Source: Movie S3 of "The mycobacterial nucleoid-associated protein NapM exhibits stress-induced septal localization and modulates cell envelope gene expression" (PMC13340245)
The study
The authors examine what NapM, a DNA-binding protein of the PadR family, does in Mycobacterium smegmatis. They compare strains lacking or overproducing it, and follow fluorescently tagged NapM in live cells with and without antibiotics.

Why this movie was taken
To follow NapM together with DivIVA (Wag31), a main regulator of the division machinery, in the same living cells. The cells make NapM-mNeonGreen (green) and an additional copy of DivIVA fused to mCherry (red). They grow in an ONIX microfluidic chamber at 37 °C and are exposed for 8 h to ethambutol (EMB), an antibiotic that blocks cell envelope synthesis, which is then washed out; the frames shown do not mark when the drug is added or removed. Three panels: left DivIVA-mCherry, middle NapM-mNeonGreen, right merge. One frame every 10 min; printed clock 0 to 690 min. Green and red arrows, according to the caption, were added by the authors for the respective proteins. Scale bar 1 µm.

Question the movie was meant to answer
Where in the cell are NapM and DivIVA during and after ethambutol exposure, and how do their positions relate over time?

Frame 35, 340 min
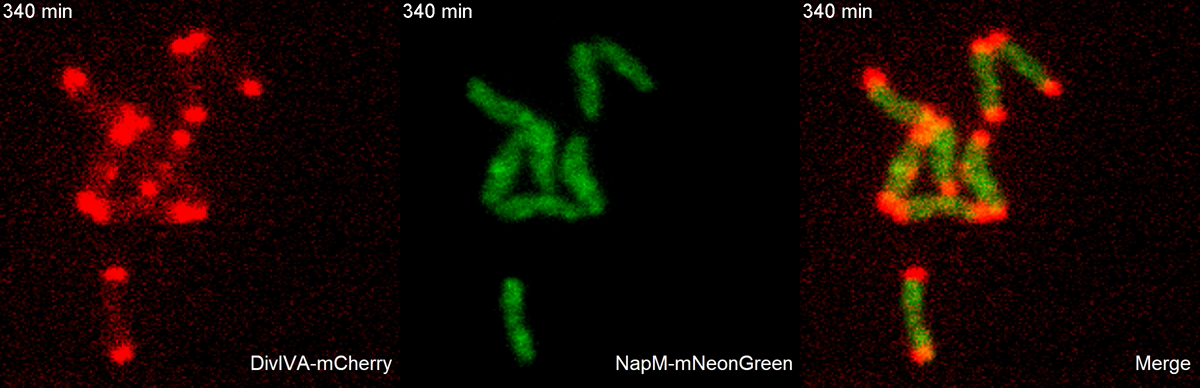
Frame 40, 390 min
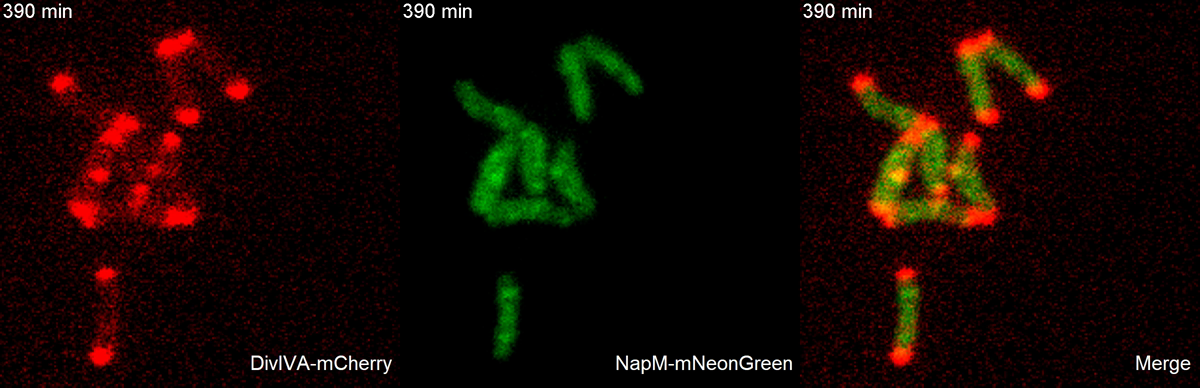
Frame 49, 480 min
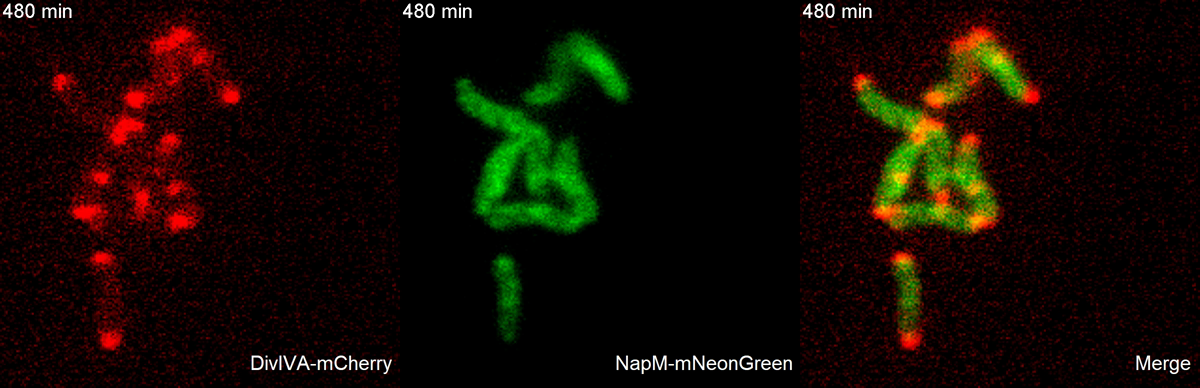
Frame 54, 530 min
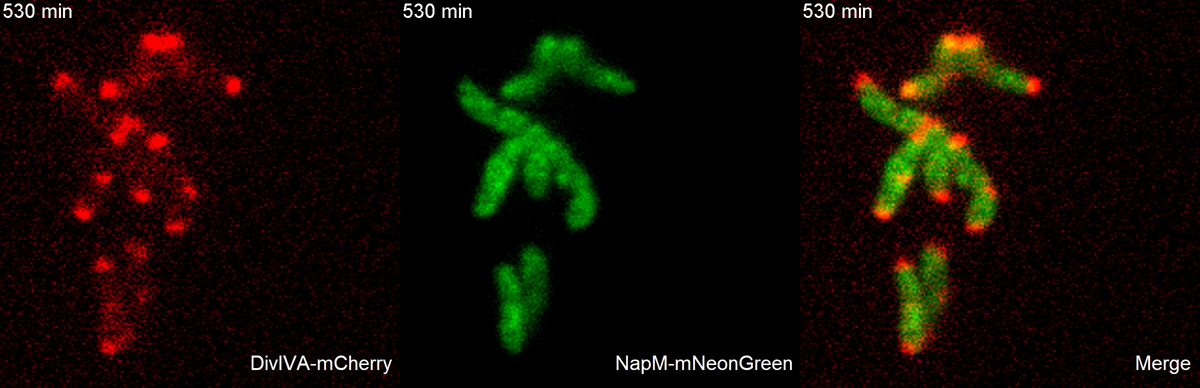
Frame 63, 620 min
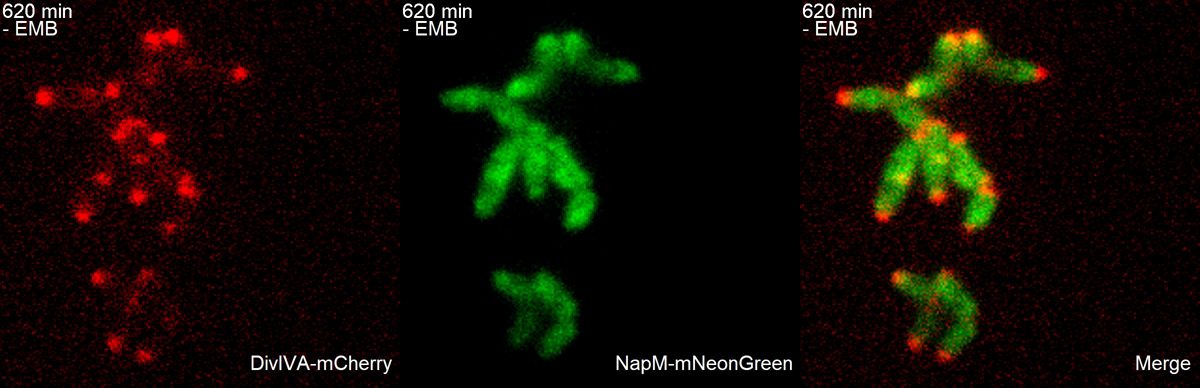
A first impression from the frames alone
NapM brightens at a new DivIVA focus, then narrows there when the cell bends. Seen: a DivIVA focus is clear by 440 min. NapM there is about 30-50% brighter than the neighbouring body from 440 to 470 min and bright again at 500 min. At 510 min the cell bends at that site, NapM narrows and DivIVA lies on the outer edge. Strong polar DivIVA foci lack such a NapM patch, which argues against simple bleed-through. Inference: NapM, or the DNA it binds, may concentrate at a maturing division site and be cleared or cut off when the septum completes. That would link a DNA-binding protein to a late step of division, for example chromosome clearance. Packed DNA or cytoplasm trapped between constrictions could look the same.

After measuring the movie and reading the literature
NapM gathers at the septum before cells snap
In drug-stressed mycobacteria the protein NapM brightens at the division site and is gone by the time the daughters snap apart, which the source paper already reports and counts.

What cannot be tested comes first. The movies carry no DNA label, free fluorescent protein or septal-wall marker, so why NapM gathers and leaves is open.

Mycobacteria end division with a sudden snap that folds the daughters into a V. The first reader saw NapM brighten at a new DivIVA focus and vanish there when the cell bends. That is right, and it is what the authors made the movie to show: their red arrow marks this focus at 440 min and their green arrow at 470 min.

At the focus NapM is on average 1.32 times the flanking body over seven frames, ranging from 1.14 to 1.53. Against this, a rod with no interior DivIVA focus shows single-frame peaks up to 1.57. Its best eight-frame average at any fixed position, however, is 1.18, and one division site before the drug averages 1.13. Persistence, not brightness in any frame, supports the patch. This is one site, so modest evidence alone.

At 510 min the cell bends. NapM at the DivIVA peak falls from 1.81 to 1.08 of the cell median and stays near or below 1.1, while DivIVA stays bright on the outer edge for over 100 min. Bleed-through is unlikely: many saturated DivIVA poles are poor in green, though not all, and Movie S2 lacks DivIVA-mCherry.

Movie S2 repeats the event clearly. Six of six arrowed bands are gone once their cells have snapped. The timing is not always abrupt: one band fades first, and one is gone 20 min before its snap, with one daughter then brighter than the other. My inference from that single cell is that completed cytokinesis, not the mechanical snap, ends the signal. Movie S1 was only viewed.

The paper reports the finding. NapM sits at the septum for 40-50 min and disappears immediately after V-snapping; it colocalizes with DivIVA at new septa and not with polar DivIVA. Supplementary Figs S13, S14 and S15 were viewed. Main Figs 5 and 6 could not be opened.

The septal reading is therefore supported and already published. The DNA-clearance idea is untested, and the paper sees no distinct nucleoid pattern for NapM in this species under optimal conditions. Two small differences remain: DivIVA does not disappear on snapping in this cell, and NapM may precede clear DivIVA at one or two sites, near the noise. Remaining interest is low.

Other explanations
1. DNA or cytoplasm trapped between constrictions: about 7%. For: no DNA or free-protein label here. Against: S2 bands are thin and span the cell at the septal plane; a trapped volume should look broader (inference).
2. mCherry bleed-through: about 2%. Against: many bright DivIVA poles are green-poor; S2 carries no DivIVA-mCherry. For: not all poles are green-poor.
3. Chance patchiness at this one site: about 5%. For: control peaks up to 1.57. Against: fixed-position mean 1.32 versus at most 1.18 in the control and 1.13 at one pre-drug site.
4. Geometry or focus change at the bend as sole cause of the loss: about 10%. For: focus could not be measured. Against: red stays bright; 1 S2 band disappears before any bend.
5. Chromosome clearance or guillotining: under 5%; nothing here tests it.
They concern different parts of the claim and do not sum to one.

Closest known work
PMC13340245 (opened, source) is nearest: same site, same enrichment, same loss at V-snapping. It differs only in saying that DivIVA also disappears. Nothing substantive is left as new.
PMC8233713 (opened by keyword passages): another nucleoid-associated protein, Rv3852, binds Wag31 and affects its polar localization; polar rather than septal.
PMC6377630 (opened by keyword; no passage on localization found): NapM as a DnaA antagonist in M. tuberculosis.
PMC10714820 (abstract only): ParA-PapM-DivIVA in M. smegmatis.

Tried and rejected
The axis fit in a check was unstable before frame 40; those rows are unused. A check had flanks reaching the rod ends and crashed on the target; a check replaced it. The S2 ratios of 1.9-2.0 in a check compare a peak with a box median that includes dim pixels and overstate the bands; axis profiles give up to 1.5. The sharpness value in a check was constant, so focus was not measured. S2 bands other than three were counted by eye. Literature searches found no earlier septal NapM report.

